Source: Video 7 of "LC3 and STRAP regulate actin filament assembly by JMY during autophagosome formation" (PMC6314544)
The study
The authors use live imaging of human U2OS cells, CRISPR knockouts and purified proteins to study how JMY, a protein that promotes actin filament assembly, is regulated in the cytoplasm and what it does in autophagy.

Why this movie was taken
It compares cells with and without JMY. Left panel, labelled JMY KO: a U2OS cell line in which the JMY gene was disrupted by CRISPR. Right panel, labelled WT: unedited U2OS cells. Green is LC3, a marker of autophagosomal membranes, most likely as a GFP-LC3B fusion; it appears as bright puncta over a diffuse background. The text describes this experiment as done upon starvation; the methods say starved cells were imaged in HBSS with 100 nM Bafilomycin A, though the caption does not repeat this. Spinning-disk confocal, 37°C, one frame per second, clock running from 0 to 59 s. Scale bar 5 µm, printed in the left panel only.

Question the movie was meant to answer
How do LC3-positive vesicles behave over one minute in cells lacking JMY compared with wild-type cells?

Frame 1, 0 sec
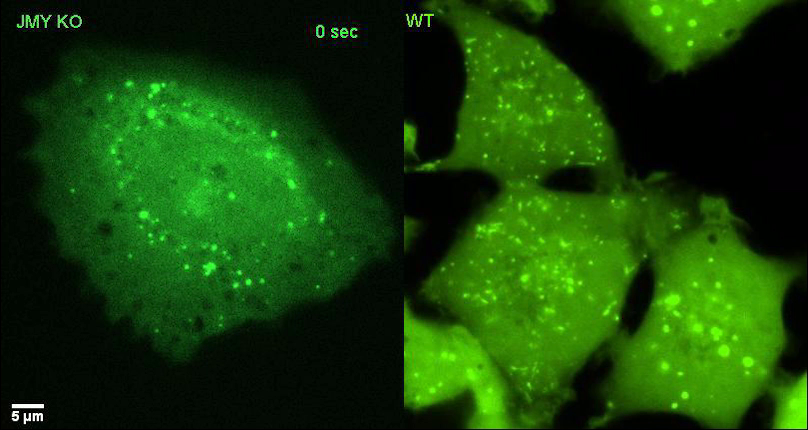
Starved U2OS cells recycle cytoplasm by autophagy: LC3 is coupled to phosphatidylethanolamine on growing autophagosomal membranes, so the diffuse signal is probably mostly soluble LC3 and the puncta mostly membrane-bound LC3. If Bafilomycin A was present, blocked lysosomal acidification and turnover would help these vesicles accumulate. Autophagosomes are known to travel on microtubules, largely by dynein, and actin assembly also helps shape and move them. JMY can nucleate actin itself and activate the Arp2/3 complex, and other work places it at autophagosomes, so the test is whether vesicles lose actin-driven motion without it.

At time zero both genotypes already carry LC3 puncta, so losing JMY has not abolished their formation. The knockout cell holds mostly compact, round puncta, many arranged around a central region that is probably the nucleus, with few near the edge. Two of the wild-type cells scatter many small puncta out to their margins, and some are short rods or streaks, which could be tubular membranes, chains of vesicles or vesicles moving during the exposure. Their wild-type neighbour instead has larger, round puncta, so cells vary within a genotype. One knockout cell, and no motion yet, cannot settle JMY's role.

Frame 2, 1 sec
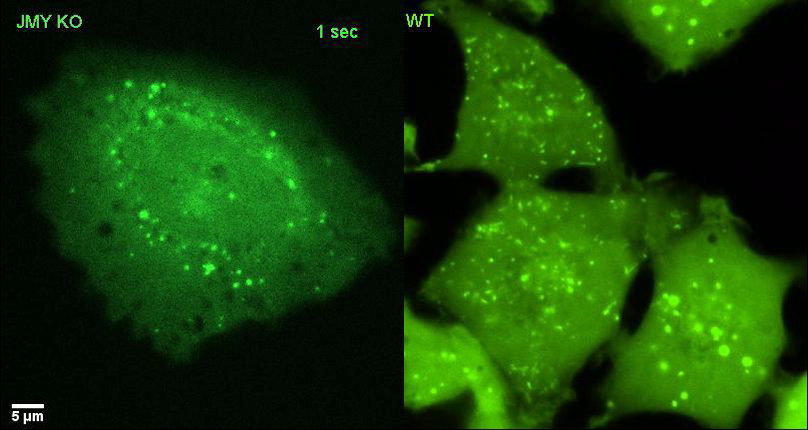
Over this first second the knockout cell's LC3 vesicles mostly hold their places: the larger puncta and clusters around the probable nucleus can be matched one to one, with shifts of no more than a fraction of a micrometre. Motor-driven vesicles in other cells often travel about a micrometre per second, so few if any of these are on a fast run. They are probably tethered, pausing or jiggling in crowded cytoplasm. One doublet beyond the perinuclear ring looks slightly more separated, which small jostling or a focus change could explain.

In wild type, the large round vesicles also stay put, while the small, dense puncta in the two neighbouring cells are harder to pair. The streak along the lower margin of the upper wild-type cell persists, which favours a tubule or a row of vesicles over blur from fast motion. Stillness in the knockout therefore cannot yet be attributed to missing JMY, since one second is too short to separate the genotypes.

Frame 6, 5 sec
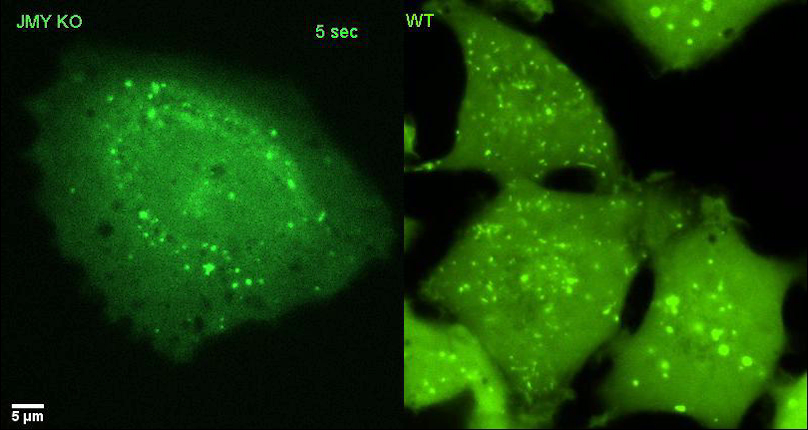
Some LC3 vesicles in the wild-type cells are now in active transport. In the cell with large, round vesicles, one vesicle leaves the narrow lower corner after 1 s and runs about 5 µm into the left flank, peaking above 2 µm/s before stopping by 4 to 5 s. A smaller vesicle covers about 2.5 µm between 3 and 5 s and comes to rest against a larger one. Traffic also runs outward: a vesicle near the lower margin moves about 2 µm toward the edge and meets its neighbour, so two vesicles that began apart now overlap as one elongated spot. That refines the earlier impression that this cell's vesicles stay put: the biggest do, while others move in bursts. The fastest run suits a microtubule motor, probably dynein, better than actin-driven motility, which is usually slower. In the neighbouring cells, groups of rods and small puncta rearrange locally, while the marginal streak persists, again favouring a tubule or vesicle row.

The knockout vesicles mostly hold position around the probable nucleus, with small shifts. The peripheral doublet has closed into one elongated spot, so its apparent separation did not last. The contrast fits reduced motility without JMY, but vesicle size, cell variability and the short interval leave it unproven.

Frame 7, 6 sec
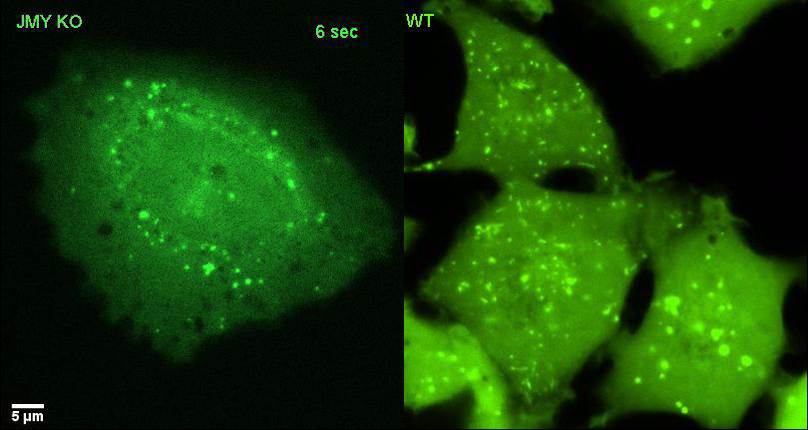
Most LC3 vesicles in both genotypes spend this second in place, so transport looks intermittent, with long pauses between short moves. In the central wild-type cell, the larger perinuclear puncta and the cluster of short rods near its upper edge keep their positions. A thin rod near the lower tip also keeps its place and orientation, so it is probably a tubule or row of vesicles. Smaller puncta between nucleus and tip rearrange by up to a micrometre or so, through short motor runs or by entering and leaving the focal plane.

At the lower margin of the wild-type cell with large vesicles, one elongated spot now resolves into two puncta, more likely neighbours parting than a single vesicle dividing.

The knockout vesicles again match one to one. The peripheral doublet looks partly separated again, which suggests two loosely associated vesicles jostling. The genotype contrast persists, but one second adds little weight.

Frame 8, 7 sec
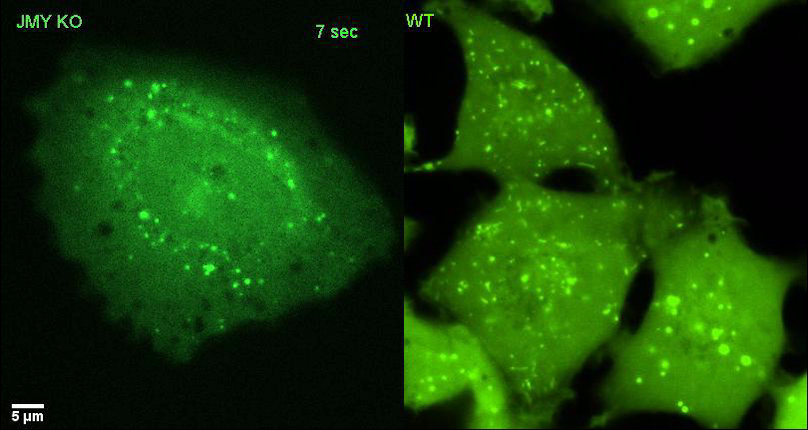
Most LC3 vesicles pause through this second in both genotypes, and no long run is evident. In the wild-type cell with large vesicles, the biggest clump stays anchored while a round vesicle at its lower edge stands out more clearly. It was already a bulge a second ago, so this is probably one member of a cluster of docked vesicles shifting slightly or coming into better focus, rather than budding. The pair at that cell's lower margin has drawn no farther apart, so the two vesicles are not yet separating for good.

In the central wild-type cell, the thin rod near the tip again keeps its place, while some small perinuclear puncta change position or brightness by amounts that focus could also explain.

The knockout vesicles match one to one, with only sub-micrometre shifts among small puncta. Because wild-type vesicles are nearly as still here, this interval does not strengthen the case for a JMY effect; a difference would have to lie in how often moves begin, or how far they go.

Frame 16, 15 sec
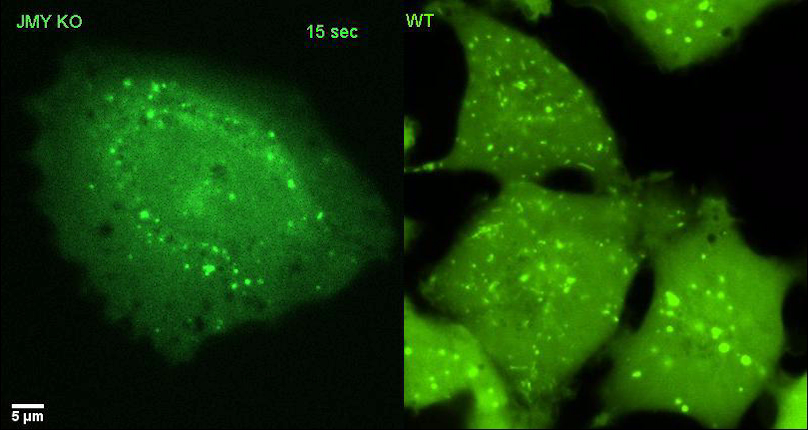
Wild-type LC3 vesicles change partners and run in both directions over these eight seconds. In the cell with large vesicles, the small vesicle resting against a larger one pulls free at 8 s, crosses about 3 µm to the left-flank punctum and joins it by 11 s. The two then travel together, about 1.5 µm outward and about 2 µm back inward, so the elongated flank spot is a doublet formed by association, not a vesicle dividing. Moving as a unit implies a tether or a shared track, and the quick reversal suggests opposing motors. Another small punctum runs about 3 µm toward the margin from beside the outermost big vesicle. Meanwhile the biggest vesicles stay anchored, and the lower-margin pair stays close but distinct.

In the central cell, small puncta between the perinuclear group and the left margin change spacing and are hard to pair, while the rod cluster near the upper edge reshapes but stays put. The tip rod and the upper cell's streak persist, supporting tubules or vesicle rows.

Most knockout vesicles still match. However, a faint punctum outside the ring runs about 2.4 µm inward between 7 and 10 s, at roughly 0.8 µm/s, and then stops. Directed transport therefore continues without JMY, probably by microtubule motors, so any defect would lie in how often vesicles move.

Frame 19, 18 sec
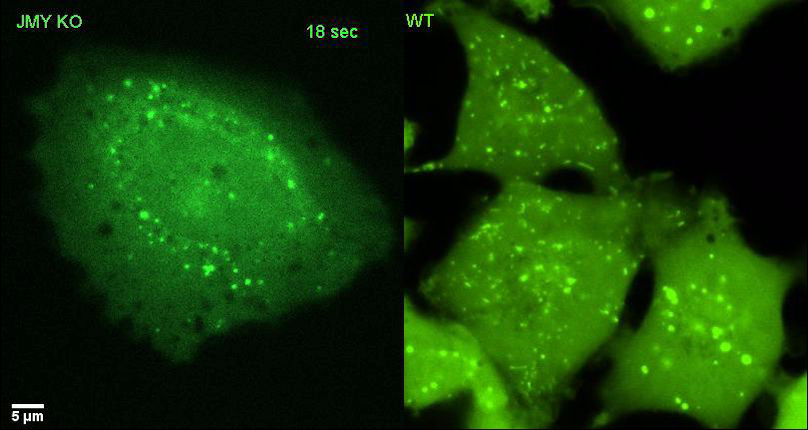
A wild-type LC3 doublet moves as a unit and then slows. In the cell with large vesicles, the two left-flank vesicles shift together by just over a micrometre toward the cell interior, most of it in the first second, and remain resolvable as two. Their association therefore survives transport, as expected of vesicles held by a tether or riding one track. This stop-and-go displacement could be a brief motor pull, probably by dynein, or an actin-driven push; one step cannot separate them. A small punctum near that cell's upper end also moves a little over a micrometre between 16 and 18 s.

Most other wild-type vesicles stay confined. In the central cell, one perinuclear clump resolves more clearly into two puncta, and small neighbours change spacing, while the upper rod cluster and the tip rod stay in place. The lower-margin pair is visible as two puncta throughout.

The knockout vesicles match one to one, with the peripheral doublet loosening again and no comparable step evident. That modestly favours lower motility in this knockout cell, but vesicle size and cell differences remain alternatives.

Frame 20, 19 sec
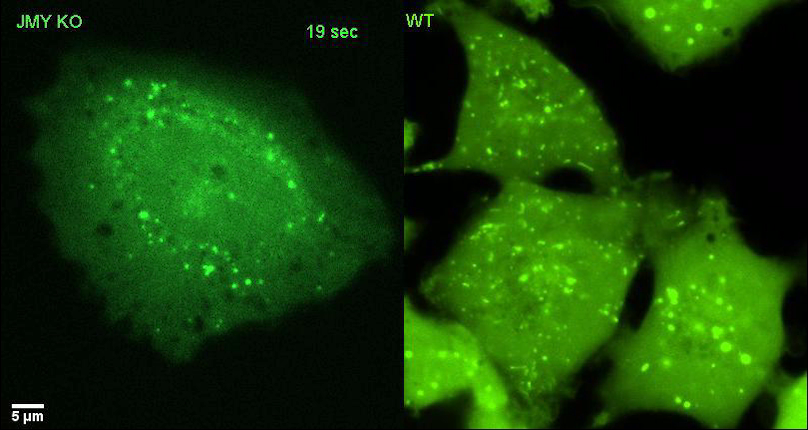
A small wild-type LC3 vesicle comes into view beside its docked neighbours, which stay put. In the cell with large vesicles, a punctum now sits about a micrometre off the outer edge of the biggest clump, where only a faint haze lay a second ago. The bulge on the clump's upper edge is still attached, so nothing shows this vesicle leaving the clump. It may have moved up or down into the focal plane, or made a fast hop between frames under a motor. The clump reshapes slightly and the vesicles below it hold position, so any force acts on single vesicles rather than carrying the group. The left-flank doublet has almost stopped advancing, with its members lined up as one elongated spot.

In the central cell, the upper rods and the tip rod keep their places while small puncta jostle. The knockout vesicles match, with only sub-micrometre jostling.

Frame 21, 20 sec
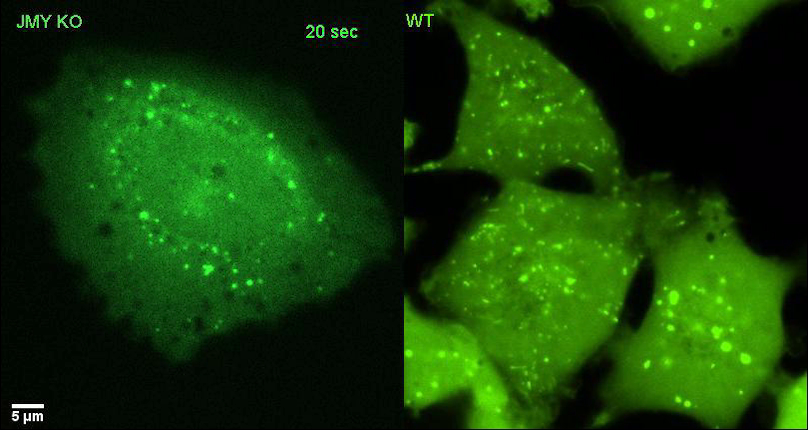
In the wild-type cell with large vesicles, the big LC3 clump parts from one of its satellites. The small vesicle that bulged from the clump's upper outer edge keeps its place to within half a micrometre, while the rest of the clump rounds into an oval and draws slightly inward, opening a gap between them. Contact is lost mainly because the clump reshapes, not because the small vesicle travels away, so the members are loosely held neighbours rather than one continuous compartment. A short motor pull, an actin push or rotation of the group could each do this. The punctum that appeared at 19 s remains nearly in place, so it is a real vesicle that has paused.

The left-flank doublet nudges inward by about half a micrometre with its members still in line. In the central cell, small perinuclear puncta rearrange while the tip rod persists. The knockout vesicles match one to one, without a comparable separation, in keeping with lower motility but not proof of it.

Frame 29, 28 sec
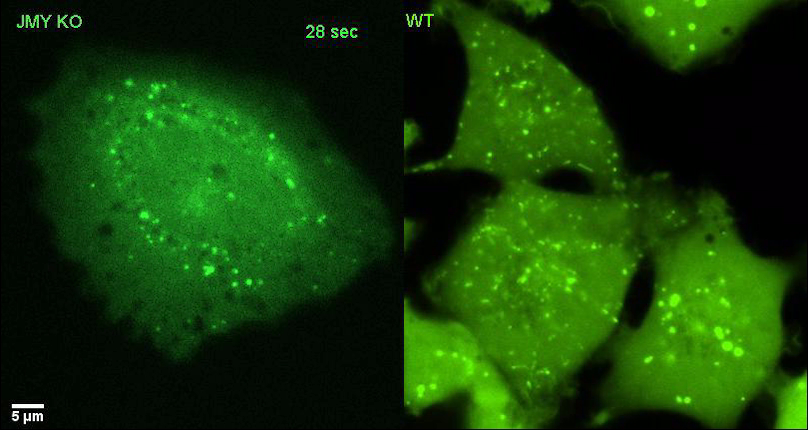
Even a large LC3 vesicle can be carried far in wild type. In the bright cell bordering the central one, a large round vesicle runs about 3.5 µm between 20 and 22 s, then continues more slowly to nearly 6 µm by 28 s, where it comes up against a smaller vesicle, both still distinct. The early speed, close to 2 µm/s, suits a microtubule motor better than actin pushing, though whether it heads inward is unclear because the cell is cut off. In the cell with large vesicles, the outermost big vesicle moves inward by about 1.5 µm, mostly between 25 and 28 s, and ends beside the next one, touching or tethered at most. The left-flank doublet drifts about a micrometre outward by 24 s and then returns, so its transport is bidirectional. The big clump keeps its small satellites close by.

In the central cell, a thin curved line of LC3 signal reaches inward from the upper rod cluster by 27 s and persists at 28 s. It could be a tubule being drawn out, small vesicles aligning on a shared track, or a structure entering focus.

The knockout vesicles still match around the ring, though a few peripheral puncta shift by up to about a micrometre, so confinement there is not complete.

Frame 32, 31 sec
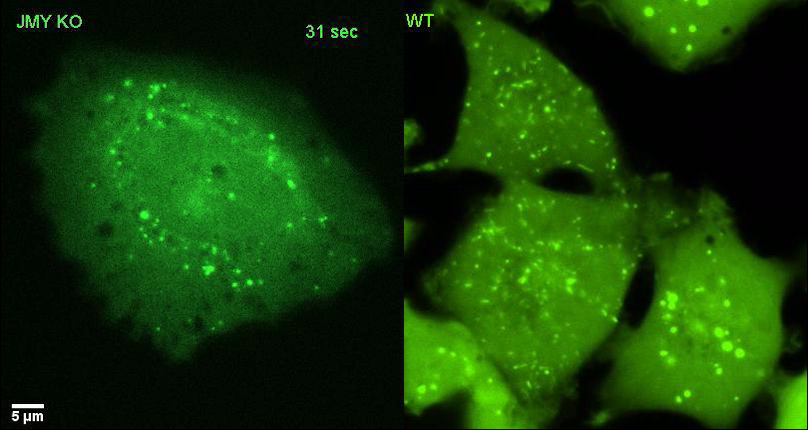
A wild-type LC3 doublet makes another burst of transport and then stops. In the cell with large vesicles, the left-flank pair moves inward by about two micrometres in the first second, then slows and settles beside a fainter vesicle. Speed that high, followed by a stall, fits a brief microtubule-motor pull, probably by dynein, better than actin-driven motility, though the path is too short to exclude actin help. Arrival next to another vesicle could be docking or chance; nothing shows fusion.

Elsewhere in that cell, a bright vesicle comes into focus at 30 s between the large vesicles and the lower margin, then moves just under a micrometre to sit beside a small punctum. One vesicle of the lower-margin pair shifts inward by roughly a micrometre, so their association is loose. The oval clump opens into two round units still in contact, so it holds at least two separate vesicles. In the central cell, the tip rods hold while small puncta rearrange.

Most knockout vesicles around the ring keep their places, with no comparable burst evident; that fits reduced motility but remains one cell.

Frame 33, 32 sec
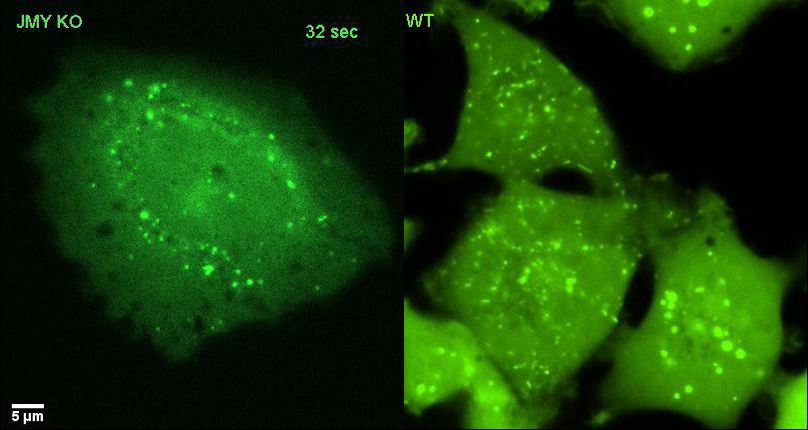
Transport in the wild-type cell with large vesicles is back to small steps, with only its lower-margin LC3 vesicles clearly shifting. The brighter member of the lower-margin pair moves farther inward by a little under a micrometre, and its dimmer partner shifts the same way by slightly less. A small punctum farther along that margin barely moves, so the whole edge is not drifting and the force acts on these two vesicles. Steps this short could be brief motor pulls or actin pushes, and similar direction alone does not show a shared track.

The left-flank doublet stays beside its fainter neighbour. The pause fits docking or stalling, but one second cannot show a stable attachment. The big clump remains resolved into rounder units without dispersing, consistent with tethered vesicles that have not fused.

In the central cell, the tip rods largely hold, as does the upper cell's streak. The knockout vesicles still match with only slight jostling, but most wild-type vesicles are equally still, so this second barely separates the genotypes.

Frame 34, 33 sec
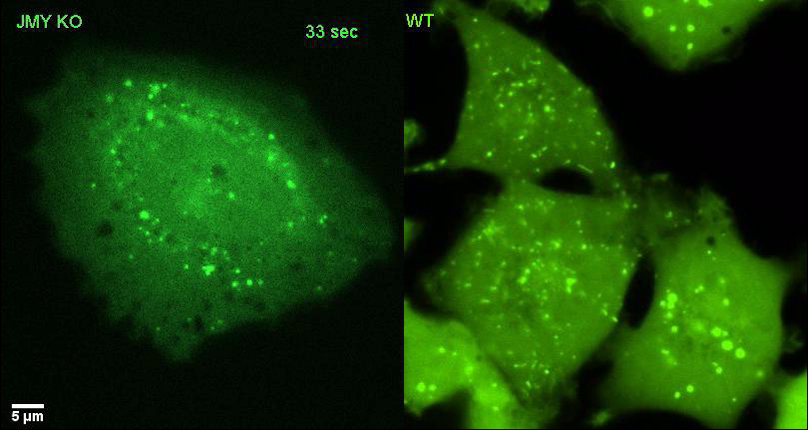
The wild-type LC3 vesicles make only sub-micrometre moves through this second, so the transport steps of the last two seconds have given way to jostling. In the cell with large vesicles, the lower-margin pair has nearly stopped, and the gap between the two has not narrowed; the earlier inward step therefore looks like a short pull that ended, not the start of a long run.

The left-flank vesicle stays beside its fainter neighbour, but both now look stretched. Two loosely held vesicles shifting or tilting through the focal plane could produce this, and it shows neither tubulation nor fusion. On the opposite side of the big clump, an elongated spot resolves into two adjacent puncta, more likely a docked pair turning than fission. The clump and the largest vesicles stay anchored.

In the central cell, the tip rods largely hold while small perinuclear puncta flicker. The knockout vesicles match one to one, so this interval adds no evidence about JMY.

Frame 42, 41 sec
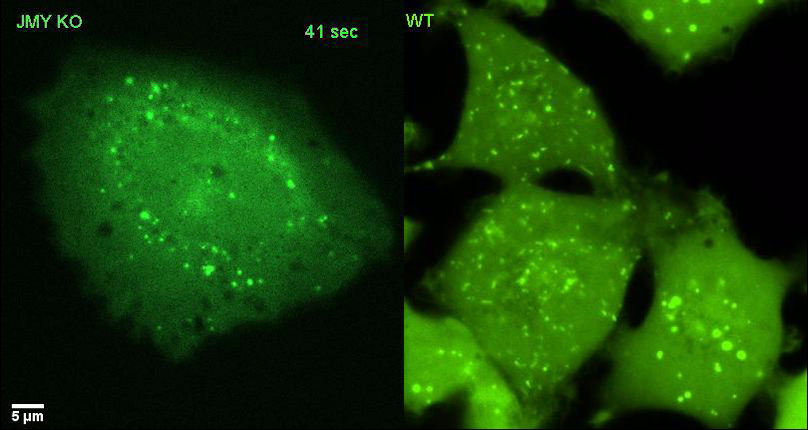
Reversal, rather than steady inward delivery, marks the wild-type vesicles over these eight seconds. In the cell with large vesicles, the left-flank LC3 doublet becomes compact and moves a little over a micrometre outward by 37 s, then holds, so its earlier inward journey was not committed. The lower-margin pair also shifts outward by about a micrometre, undoing much of its inward step. LC3 vesicles in other cells likewise move both ways (PMC8732932), as expected when opposing motors share a cargo; actin pushing or elastic recoil of the cytoplasm could also contribute.

The outermost big vesicle moves just under a micrometre away from its neighbour, then returns partway. That fits a loose tether and further argues against fusion, while the big clump stays anchored. On the inner side of this cell, one spot parts into two puncta.

In the knockout, ring vesicles largely match, but two others step. The faint punctum outside the ring moves about 1.4 µm farther inward between 36 and 37 s, and a small punctum in the lower part of the cell moves about 1.2 µm in the next second. Transport therefore persists without JMY, so any defect would be partial.

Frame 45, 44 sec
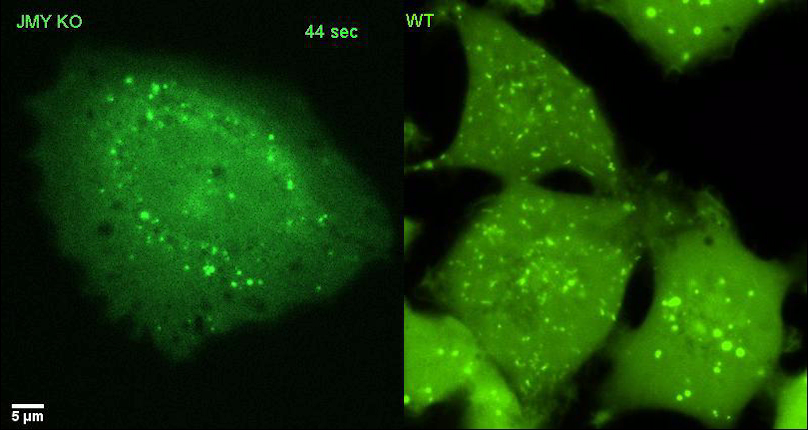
Two LC3 vesicles make clear runs in wild type during this interval. In the bright cell bordering the central one, a large round vesicle travels about 2.5 µm over three seconds, leaving a partner that shifts only slightly, so the two were not firmly attached. It heads back toward the side it came from at 20 to 28 s, another reversal. In the cell with large vesicles, a smaller vesicle leaves its neighbour and runs about 3 µm toward the cell margin at roughly a micrometre per second. Such an outward run suits a kinesin more than dynein, though a long actin push is not excluded. Vesicle size therefore does not dictate stillness, since both large and small vesicles run. Two smaller vesicles in the bright cell close into one spot, which could be docking or overlap.

In the central cell, a small pair below the perinuclear group shifts by about a micrometre and turns, and a lone punctum brightens nearby by 43 s and persists, probably entering focus. The big clump and the largest vesicles of the neighbour mostly jostle.

The knockout ring vesicles largely match, without a comparable move, though one cell cannot isolate JMY's contribution.

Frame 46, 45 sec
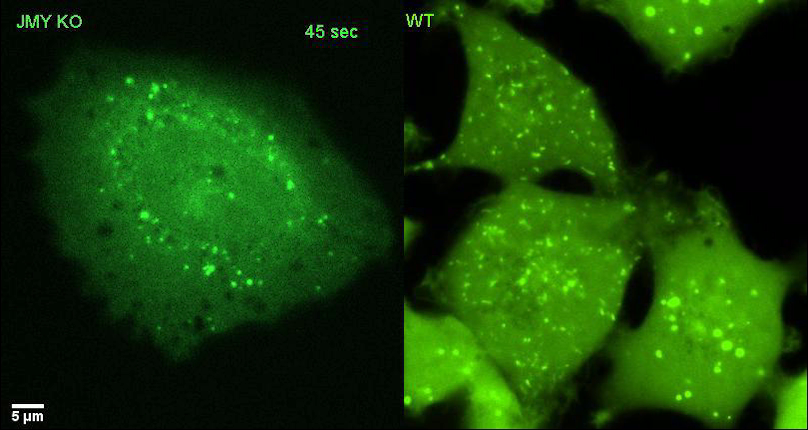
Most LC3 vesicles in both genotypes spend this second paused, with only local jostling and no long run. In the wild-type cell with large vesicles, the outward-running vesicle slows to a step of about half a micrometre, so its run is ending short of the margin. The big clump keeps its place but pulls into a more compact oval, so the small satellite on its outer side stands clear of it. The satellite itself barely moves, so the clump's members have probably shifted or turned against each other, as expected of a loosely tethered group. The left-flank doublet and the lower-margin pair hold position, so neither has resumed transport.

In the central cell, the lone punctum that brightened at 43 s moves by just under a micrometre, while the bright perinuclear clump stays as two touching puncta. A brief motor pull or an actin push could explain the step.

The knockout vesicles match one to one with sub-micrometre shifts, so this interval adds almost nothing about JMY.

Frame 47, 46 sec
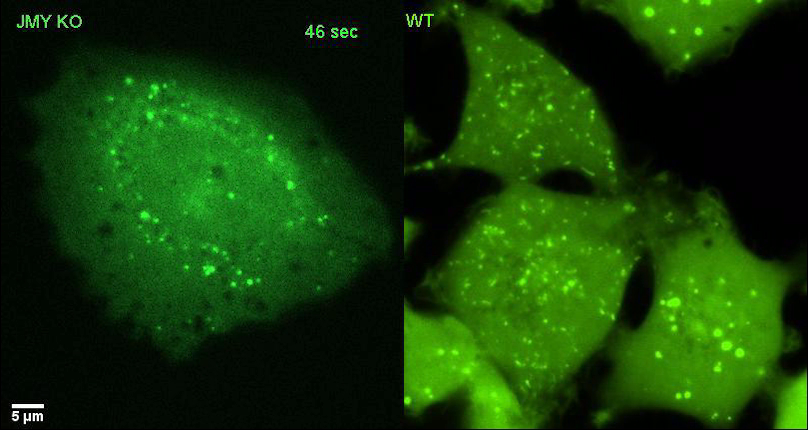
The wild-type LC3 vesicles stay paused for another second, and the only clear change is a reshaping inside one tethered group. In the cell with large vesicles, the big clump stays anchored, but its outer end now tapers toward the small satellite, narrowing the gap that stood out at 45 s. The satellite barely moves, so the clump's own members have probably shifted or turned, and the compact oval was a passing arrangement. Thermal jostling or weak motor and actin forces on loosely linked vesicles would suffice; nothing here shows fusion or budding. The largest round vesicles and the left-flank vesicle hold position, and one member of the lower-margin pair moves only a few tenths of a micrometre.

In the central cell, the perinuclear clump remains two puncta and the rods along the margin keep their places. The knockout vesicles also match one to one, so both genotypes are in a pause and this second does not separate them.

